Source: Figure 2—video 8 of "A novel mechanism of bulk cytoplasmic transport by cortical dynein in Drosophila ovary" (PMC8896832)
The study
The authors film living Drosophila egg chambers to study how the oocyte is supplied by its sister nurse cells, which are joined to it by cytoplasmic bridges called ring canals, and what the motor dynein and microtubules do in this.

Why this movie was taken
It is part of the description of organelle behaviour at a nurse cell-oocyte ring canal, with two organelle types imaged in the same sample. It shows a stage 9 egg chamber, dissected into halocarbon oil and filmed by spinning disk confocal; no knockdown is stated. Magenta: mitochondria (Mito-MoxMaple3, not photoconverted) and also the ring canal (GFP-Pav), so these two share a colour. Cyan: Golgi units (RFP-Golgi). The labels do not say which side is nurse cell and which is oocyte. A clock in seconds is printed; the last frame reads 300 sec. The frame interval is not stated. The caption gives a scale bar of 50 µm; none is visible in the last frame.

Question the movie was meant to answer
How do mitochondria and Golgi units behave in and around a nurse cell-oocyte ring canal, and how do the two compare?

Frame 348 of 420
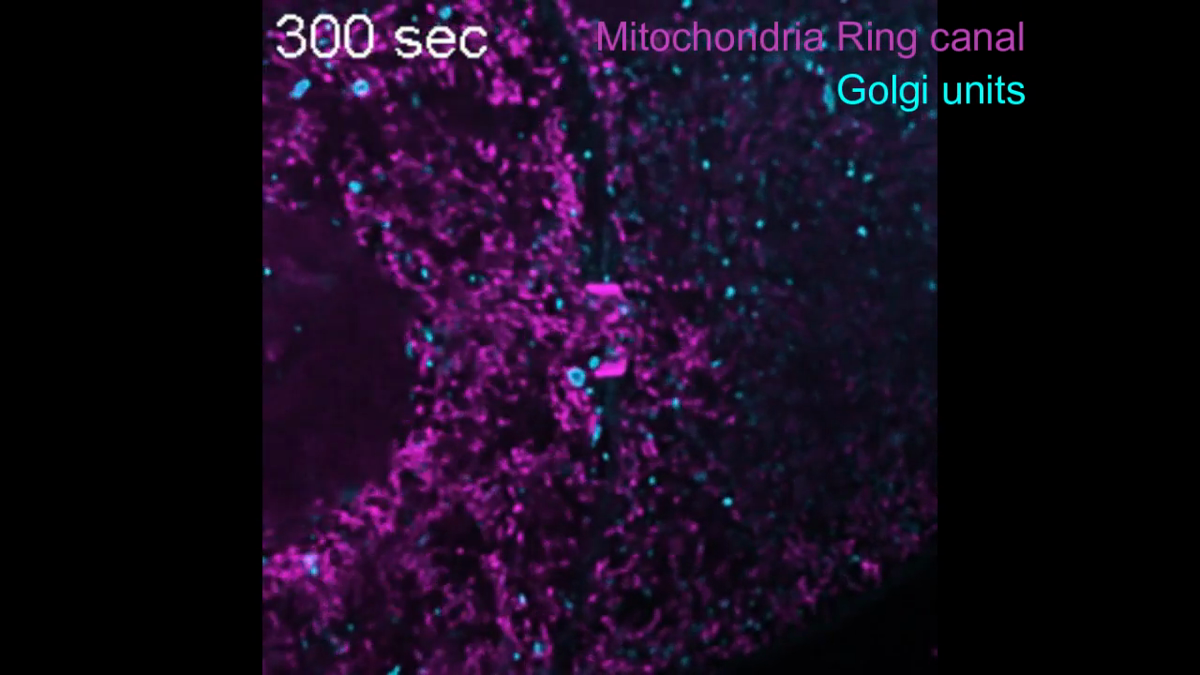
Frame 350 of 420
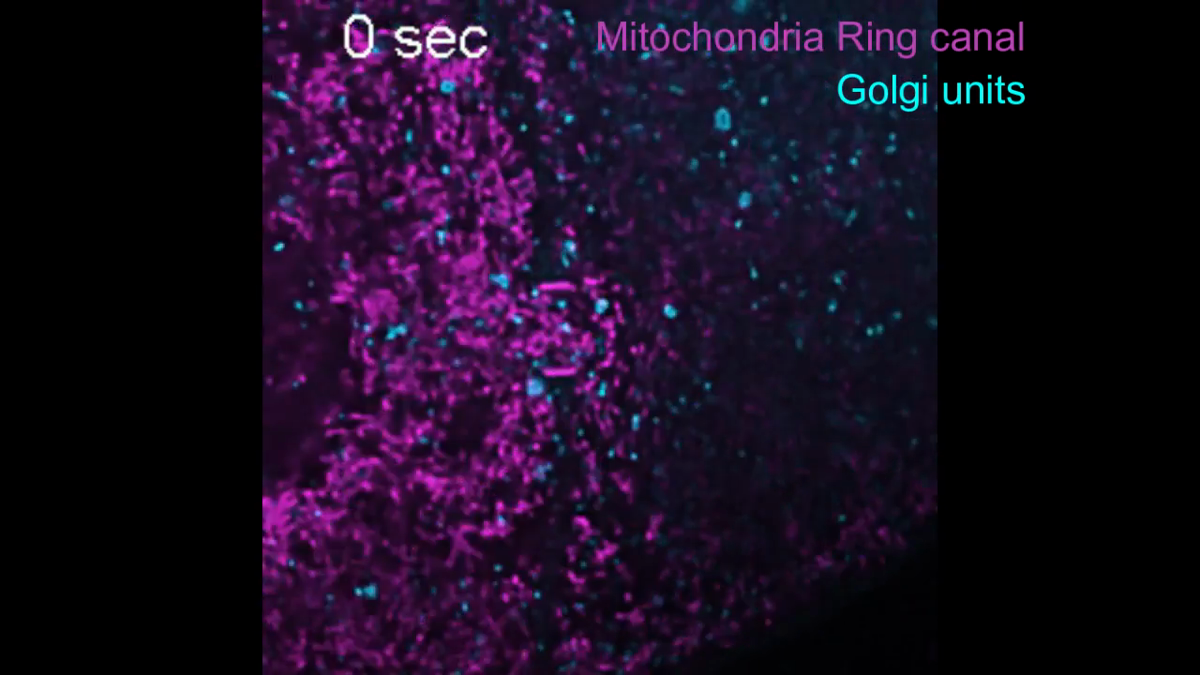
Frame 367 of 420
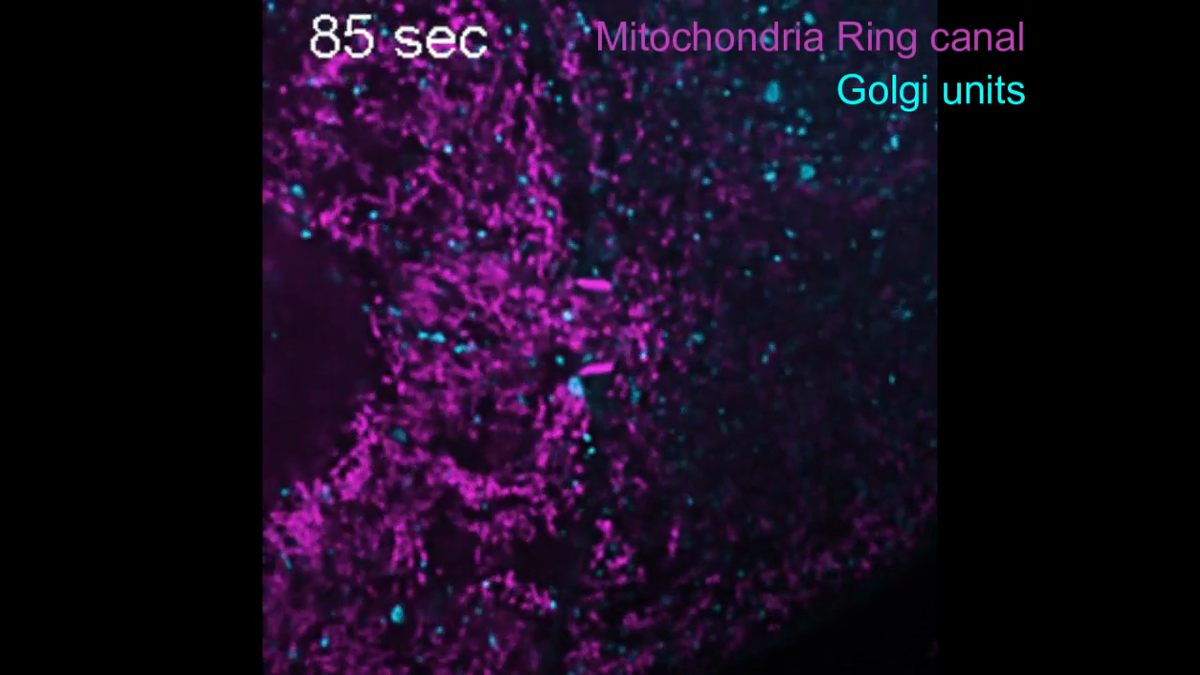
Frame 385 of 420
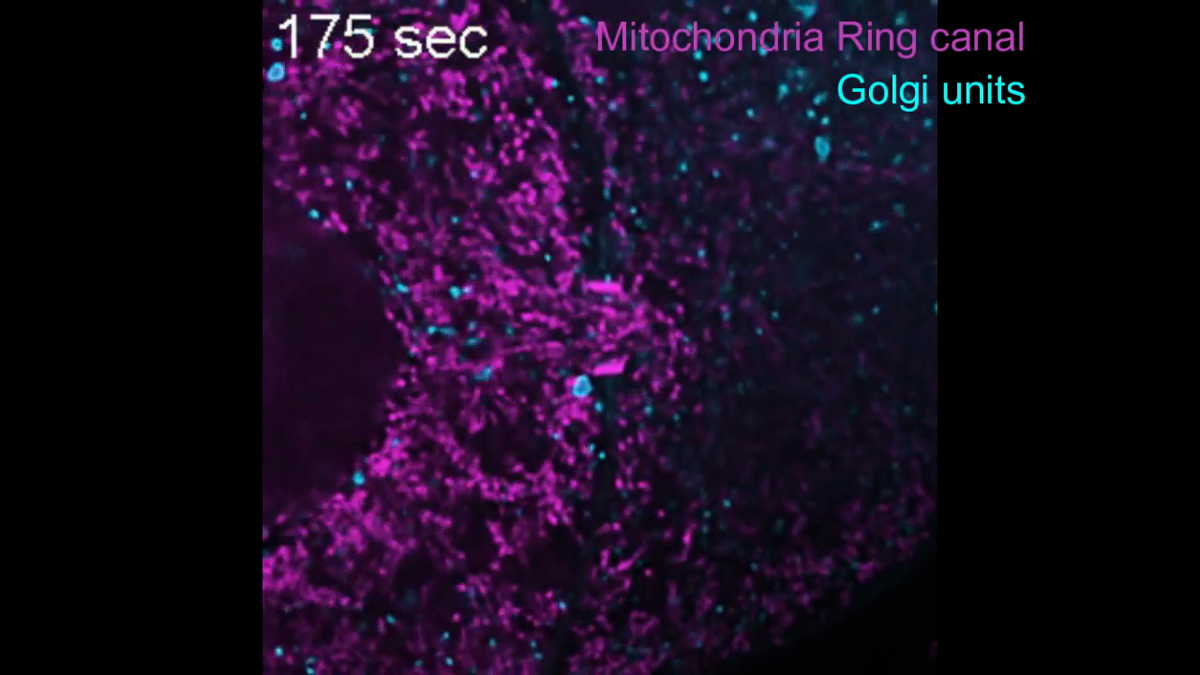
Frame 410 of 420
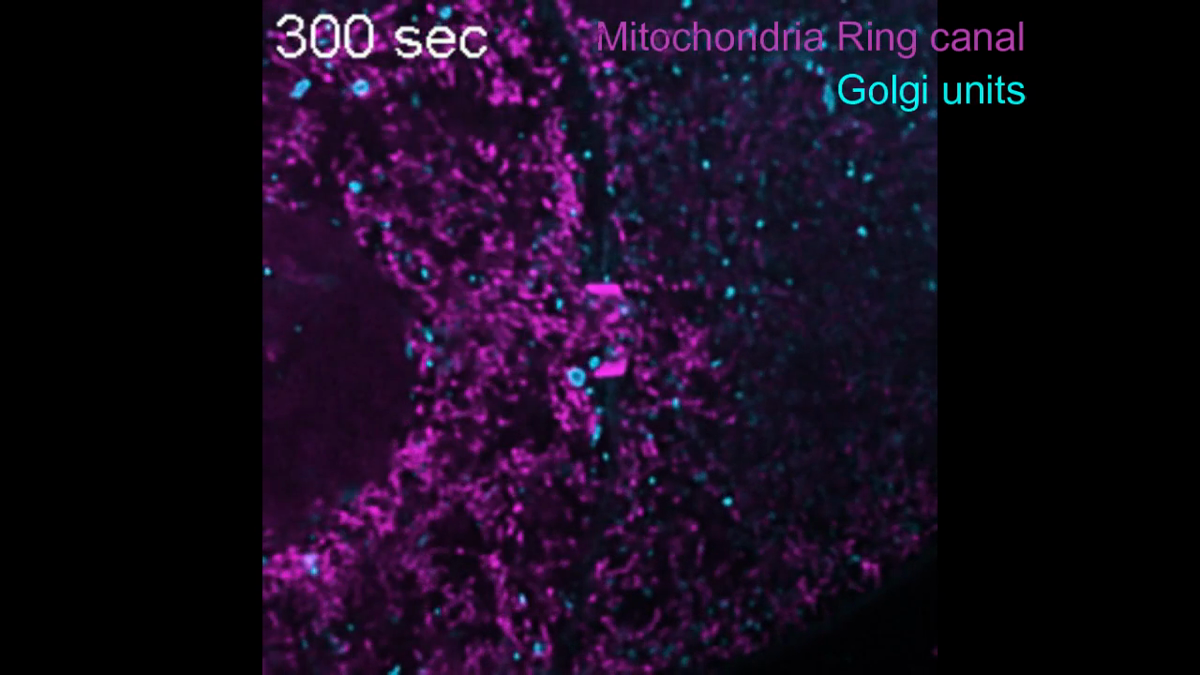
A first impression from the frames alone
One Golgi unit waits, then makes a fast run of nearly 8 µm to the canal rim and stops. Seen: a bright unit on the canal side of the row is still until about 265 sec, then reaches the rim by 285 sec, peaking near 0.7 µm/sec, while nearby mitochondria move about 0.03 µm/sec. Inference: this stop-go-stop behaviour does not match the general stream and suggests a second delivery mode. A motor could carry the unit, or it could be attached to a microtubule that itself moves. Identity over the 5 sec steps is probable but not proven.

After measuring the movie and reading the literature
One Golgi unit sprints to the canal rim
In one event in one fly egg chamber, a Golgi unit sat almost still, then crossed about 8 micrometres to the edge of the bridge into the egg in 15-20 seconds while the mitochondria around its path barely moved.

First, what is missing: this is one event in one egg chamber. No microtubule label, no sub-second imaging and no dynein-loss Golgi movie exists here, so its cause is untested, and none of four other movies opened shows an equivalent (two measured, two only glanced at).

What is seen: in the second zoom pass, a bright Golgi unit on the canal side of the perinuclear row is almost still from about 245 to 265 s. It starts partly with the local flow, then covers 3.7 µm and 2.8 µm in two successive 5 s steps and is fixed beside the lower ring-canal bar from 285 s to the end of the track at 295 s. Registration gives 0.079 µm per pixel, so the reader's "nearly 8 µm" and "near 0.7 µm/s" stand. During the two fast steps mitochondria on the path moved at most about 0.03 µm/s. Afterwards they moved up to 0.13 µm/s while the unit stayed put, which fits its being held, though only briefly.

Could it be two units? Each step has one bright candidate, in line and with matching peak brightness. A blind detector found it again, one of 3 bright hits against 0 in 10 shuffled nulls. Against this, the summed signal drops by a third at the last link, and the other two hits looked ambiguous by eye, so I put mislinking at 0.2.

The interpretation is partly supported. For those 10 seconds this unit did not ride the mitochondrial stream. "A second delivery mode" is wider than one event can carry. The source paper reports that nurse-cell microtubules snake and that inert GEM particles move fast and linearly; its plotted control speeds extend through 0.5-0.9 µm/s with far fewer in dynein knockdown. A Golgi unit stuck to a sliding microtubule would look the same as one walked by its own dynein, which the authors cannot completely exclude. My own GEM test did not back the paper in that speed range: control was at its null and the knockdown above it. I judge the test swamped by crowded spots, but it is no support.

The nearest known work is the source paper itself. It plots Golgi only inside the canal and gives no Golgi speed. What is left as new is one Golgi unit running fast to the rim through near-still neighbours. Rim actin as the trap is a guess from the companion movie. Sub-second imaging with labelled microtubules, and Golgi filmed in the gliding-only Kin14 rescue, would separate walking from riding.

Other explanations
(1) Golgi-bound dynein walking towards the canal, about 0.35: speed and stop-go-stop fit; the authors cannot completely exclude cargo motors. Untested. 
(2) Passive attachment to or drag by one sliding microtubule, about 0.35: fits the paper's GEM data; nearby mitochondria do not follow, but my blocks are 45 px (3.6 µm) wide and a narrower drag zone would be missed. Untested. 
(3) Mislink of two units, about 0.2: needs coincident swaps at two successive steps; the signal drop at 407 and the ambiguous companion hits of the detector count for it. 
(4) Drift, focus jump or splice: rejected; bars and neighbours stay still and frame-change is ordinary at 403-407. 
(5) Local jet of a few µm width: under 0.05 for the two fast steps; mitochondria there moved at most 0.03 µm/s. 
The stop: trapping by rim actin is only a guess; Fig 3-video 2 shows F-Tractin fibres with Golgi near the rim, but actin is unlabelled here, and Golgi and F-Tractin share a grey panel there.

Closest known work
Nearest: PMC8896832 (source, opened). Same: nurse cells, fast linear dynein-dependent cargo motion, speeds covering this one. What is left as new: one Golgi unit doing it through near-still mitochondria and stopping at the rim. PMC13015778 (opened, keyword passages; abstract): proposes cargo co-migrating with moving microtubules; no hit for nurse cells or ring canals. PMC2980492 (opened, keyword passages): nurse cell-to-oocyte RNA transport is dynein-powered; not Golgi. PMC10202831 and PMC10948360 (not opened, abstracts only): oskar RNPs delivered from nurse cells by dynein. Lu et al. 2021 on Short stop at ring canals, cited by the source for its Golgi line, was not found in the search and remains an untested lead.

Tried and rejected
Highlight-box calibration (about 0.052 µm/px) would cut the run to about 5.6 µm; rejected by registration. Census of all spots: 11 against 7.6 ± 1.9 here and 13 against 12.2 ± 3.4 in Fig 3-video 2, so no rate is claimed. GEM test: 0.3-0.5 µm/s, 46 against 6.4 in control but also 23 against 7.9 in Dhc64C-RNAi; 0.5-1.1 µm/s, 152 against 143 in control and 241 against 198 in Dhc64C-RNAi: unusable for the run's speed and not in favour of a dynein contrast there. Two other bright hits (frames 392-393), a possible chain along the nuclear edge away from the canal, have ambiguous links and are not counted. Frames 341-345 as a repeat: same recording.

